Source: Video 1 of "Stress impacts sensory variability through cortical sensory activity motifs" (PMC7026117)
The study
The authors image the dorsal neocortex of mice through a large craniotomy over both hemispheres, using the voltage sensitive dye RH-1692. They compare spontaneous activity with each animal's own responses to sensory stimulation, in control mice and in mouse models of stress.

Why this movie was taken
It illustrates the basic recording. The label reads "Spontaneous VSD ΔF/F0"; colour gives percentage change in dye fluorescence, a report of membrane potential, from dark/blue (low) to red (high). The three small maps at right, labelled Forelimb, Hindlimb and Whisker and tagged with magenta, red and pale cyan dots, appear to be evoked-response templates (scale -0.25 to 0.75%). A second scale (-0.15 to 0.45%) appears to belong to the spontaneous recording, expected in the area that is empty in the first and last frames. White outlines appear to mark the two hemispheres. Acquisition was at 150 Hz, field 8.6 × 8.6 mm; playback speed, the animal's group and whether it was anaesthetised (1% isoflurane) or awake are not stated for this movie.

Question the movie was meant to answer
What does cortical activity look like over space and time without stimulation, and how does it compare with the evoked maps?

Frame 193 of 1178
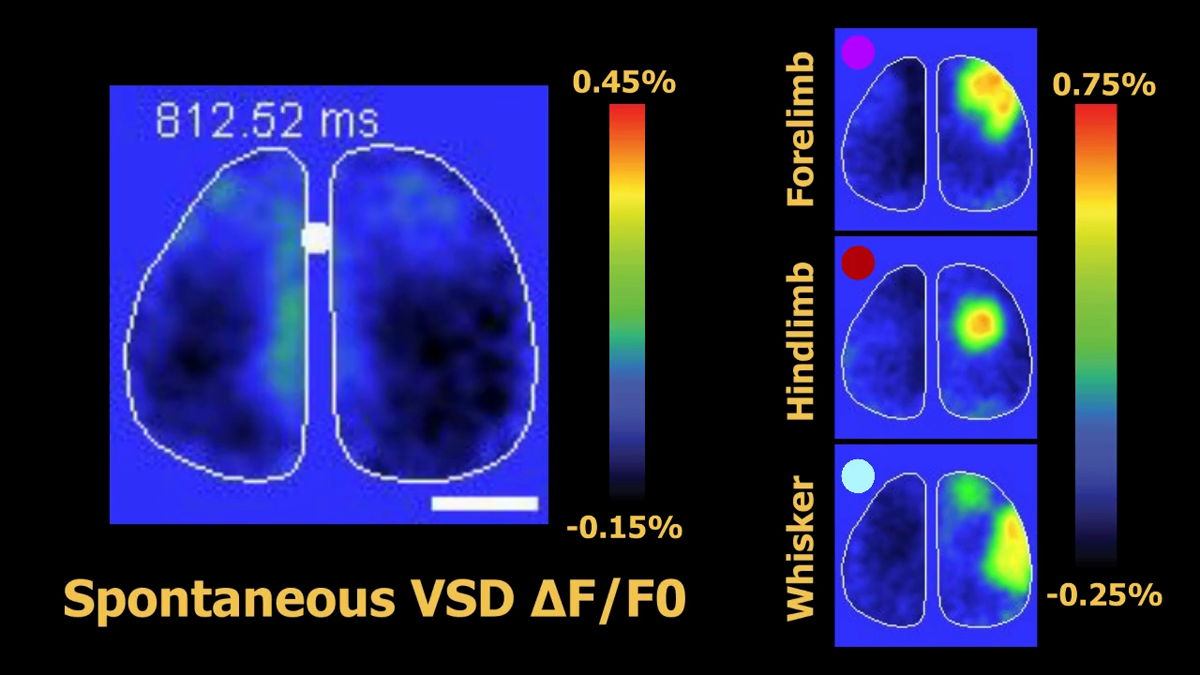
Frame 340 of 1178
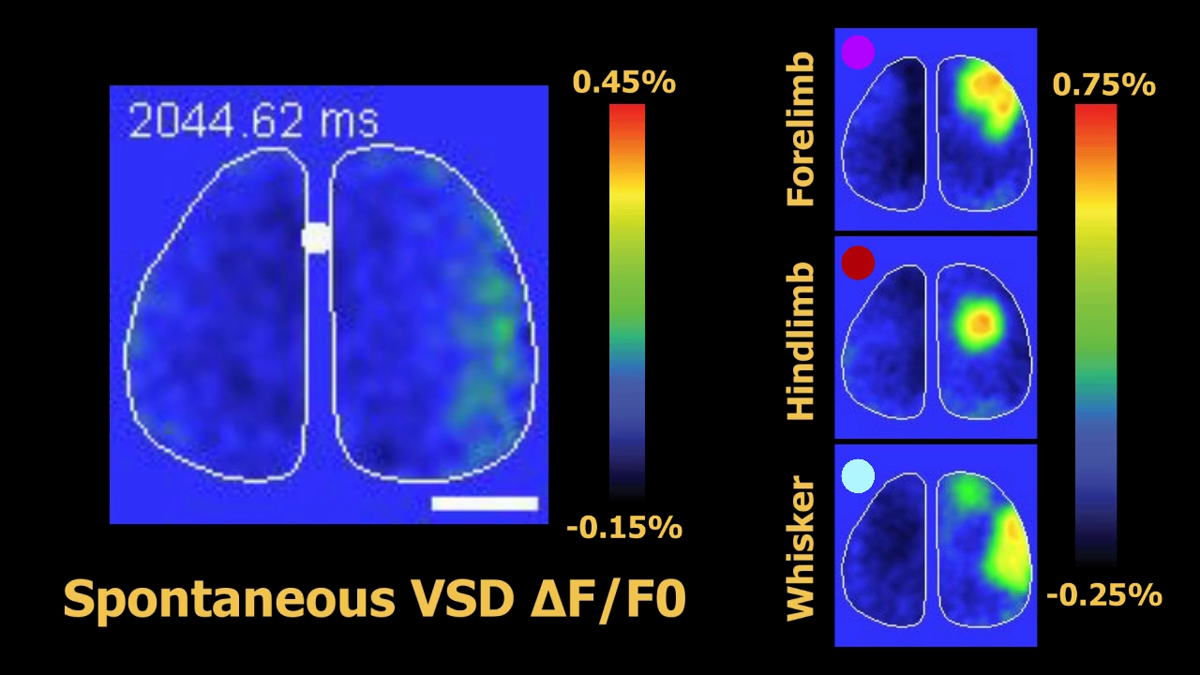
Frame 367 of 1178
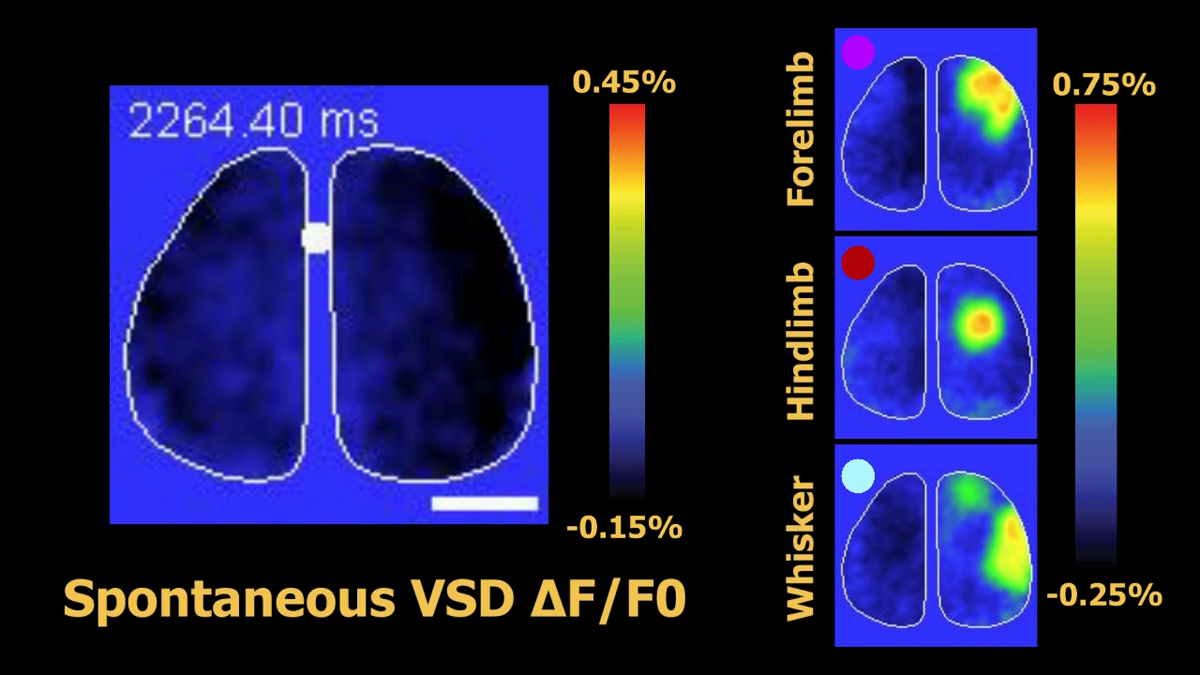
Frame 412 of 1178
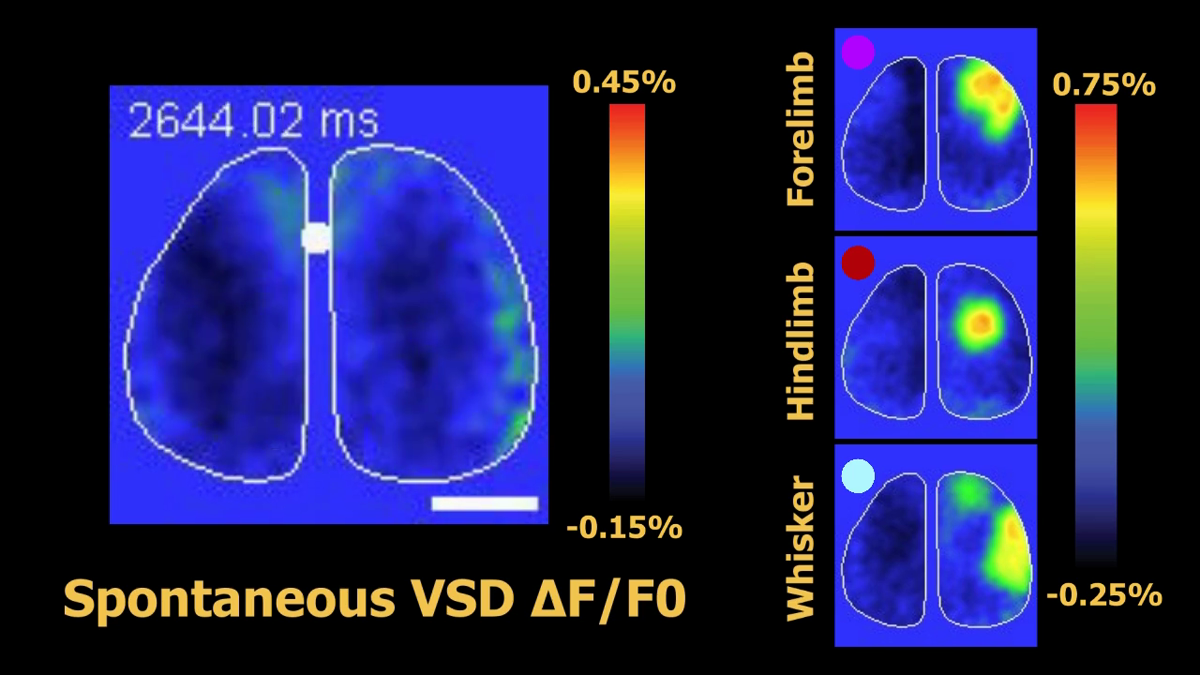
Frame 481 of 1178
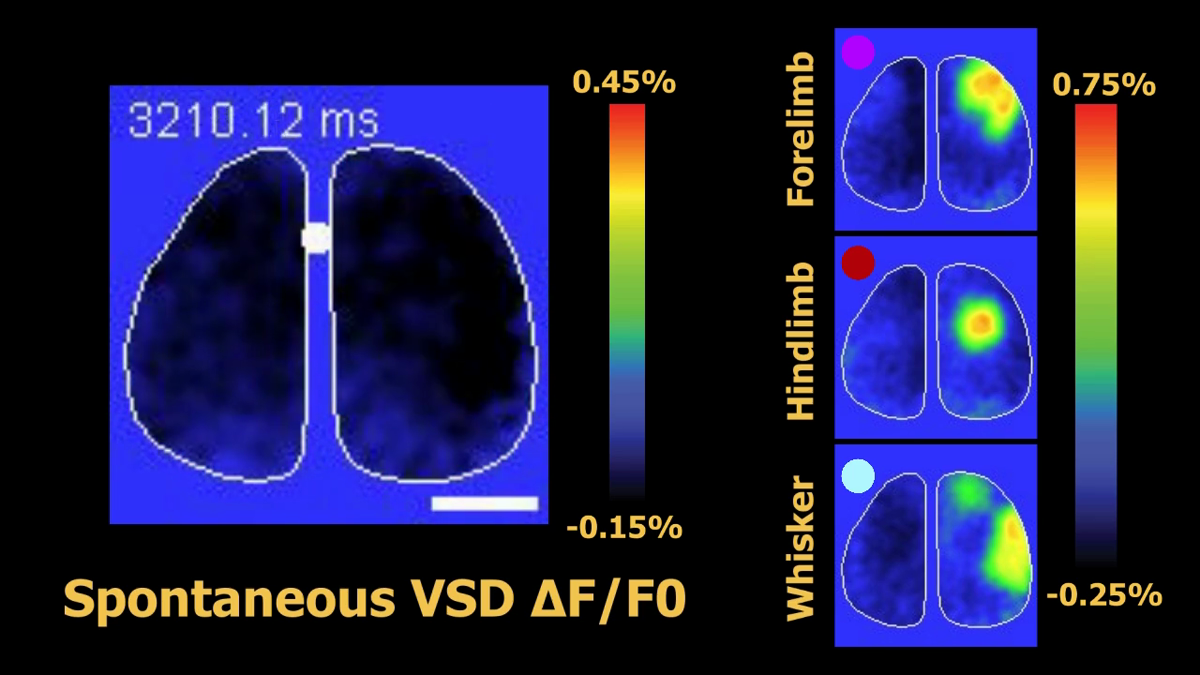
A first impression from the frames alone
Global depolarizations may be locked to one phase of the half-second margin rhythm. The notes treat the 0.49 s lateral rhythm as an overlay independent of the waves. Extrapolating a clock from quiet-phase lows (about 1300, 1795, 2270, 4225, 5162 and 8180 ms; period about 0.49 s), I compared it with the midpoints of the nine listed broad waves. Eight fall roughly 50-170 ms after an expected low, within about a quarter of the cycle. The exception, near 3630 ms, is the wave led by barrel cortex. The last waves (about 4780, 5840, 6325, 7330 and 8800 ms) are separated by close to 2, 1, 2 and 3 cycles. If the rhythm is breathing, respiratory feedback (for example olfactory or brainstem drive to thalamus and cortex) could gate when a ready cortex enters an Up-like state; breathing-coupled slow activity is known from other work. Alternatives: breathing-linked movement or blood volume adds to the apparent wave peak, or chance with nine events. The clock is extrapolated from approximate times and fits the earliest lows (near 390 ms) less well.

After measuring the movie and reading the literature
Brain waves may loosely follow half-second edge rhythm
A steady half-second flicker, possibly breathing, is real at the edge of this one mouse brain, and the middles of eight of nine large waves fall soon after its low points, but nine waves are too few to show that the flicker sets when waves begin.

Do large spontaneous waves over mouse neocortex begin at a preferred moment of a half-second rhythm at the brain's edge? The tests that would settle this (a breathing trace, a dye-insensitive channel, more recordings) cannot be run here, and the best available one, onset timing, did not reach significance with all nine waves.

I converted colours to approximate signal and compared the right lateral rim with central cortex. The rhythm is real: a 2.05 Hz line with harmonics, and 18 dips with mean interval 488 ms that fit one straight clock to 23 ms, including the early lows. In quiet periods it is strongest at the right rim and faint centrally, with near-uniform phase over much of the tissue. That fits breathing-linked movement or blood volume, but the source is untested.

The reported coincidence is there too. Eight of nine wave midpoints fall about 5-180 ms after a rim low; the wave near 3630 ms does not.

Whether this is phase-locking remains open. Raw 20% rise gives R=0.33, p=0.39, and 12 area-based onset definitions give p above 0.1. Midpoint and half-fall are nominally significant, but with shuffled wave segments and five landmarks counted, p is 0.093, or 0.058 after overlay removal. Onset phase shifts from 0.63 in the first five waves to 0.90 in the last four.

Several results favour coupling. Removing the overlay leaves midpoints clustered and strengthens onset locking, to p about 0.07-0.08 at best, so simple addition of an artefact is a poor account. The clock from quiet lows alone gives midpoint p=0.008 and peak p=0.027, and a period search on midpoints lands at 494 ms. The last four waves are tightly phased (post hoc), and three of the last four intervals are near whole cycles (peaks). Nine events with 90 ms jitter would be missed half the time; only tight locking is unlikely.

I put chance at about 45% and weak real coupling at 35%. The paper's text and five figures do not address this. Breathing-modulated UP and DOWN onsets are established in mouse prefrontal cortex with recorded respiration, and respiration artefacts are recognised in voltage-dye preparations. If real, what is new is the setting: dorsal bihemispheric waves. The claim covers nine waves in one recording, no more.

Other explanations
1. Genuine weak coupling of wave timing to the rhythm (about 35%). For: midpoints survive overlay removal (R=0.65, p=0.018) and hold in left central cortex (R=0.67, p=0.013); raw half-rises of all nine fit in about half a cycle (0.59-1.11); onset locking rises, not falls, when the overlay is removed; last four waves tightly phased; breathing biases UP/DOWN onsets in mouse prefrontal cortex (PMC8786964). Against: onset locking still misses p<0.05; onset phase moves from 0.63 (first five) to 0.90 (last four); correction for landmark choice leaves 0.058-0.093; respiration unrecorded.
2. Additive artefact creates or reshapes the apparent wave timing (about 10%). For: the overlay reaches central cortex at 0.047% peak-to-peak. Against: wave heights are 0.15-0.31%, and removing it leaves midpoints as clustered and onsets more so. A state-dependent artefact would not be removed by a quiet-cycle template.
3. Phase distorted by the waves, because central cortex was regressed out (about 10%). For: the method is open to it. Against: the clock from six quiet lows gives the same midpoint result, and all dips fit a straight line.

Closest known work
Nearest, opened by passages: PMC8786964. UP and DOWN state onsets in mouse prefrontal cortex are strongly modulated by breathing phase, including after olfactory deafferentation. Same: breathing times cortical Up-state onsets. Different: recorded respiration, electrophysiology, quiescence and sleep. Left as new, if true: a similar bias in dorsal bihemispheric waves seen with voltage dye; here breathing is only inferred and onset locking not significant.
PMC5226946 (opened by passages): review of breathing-locked cortical rhythms, including anaesthetised rodents; no such wave test in the passages read.
PMC5874445 and PMC6814845 (opened by passages): voltage-dye preparations covering cortex with agarose and glass to reduce respiration artefacts (and heartbeat in the first). Same: the artefact is recognised. Different: no wave-phase test in the passages read.
PMC4408844 (opened by passages): says ratiometric signals are crucial for correcting haemodynamic components; nothing on wave phase.
PMC3403600, PMC5915406 (search listings only): respiration-coupled rhythms in mouse brain, not dye-imaged waves.

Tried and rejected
Circular shift of waves against the clock was rejected as a null: the clock is so regular that shifting barely changes R. Replaced by shuffling inter-wave segments with jitter. My first view that onset is clearly the least-locked landmark, and that overlay removal changes nothing, was dropped: raw onset is weakest, but after removal it is comparable to peak and slope. Frame-to-frame differences found no frozen or repeated frames. Colour inversion uses approximate anchors and clips at -0.15%. Leave-one-out: midpoint p 0.003-0.063 raw, 0.003-0.046 corrected; corrected 20% rise 0.053-0.174; corrected half-rise 0.032-0.15.

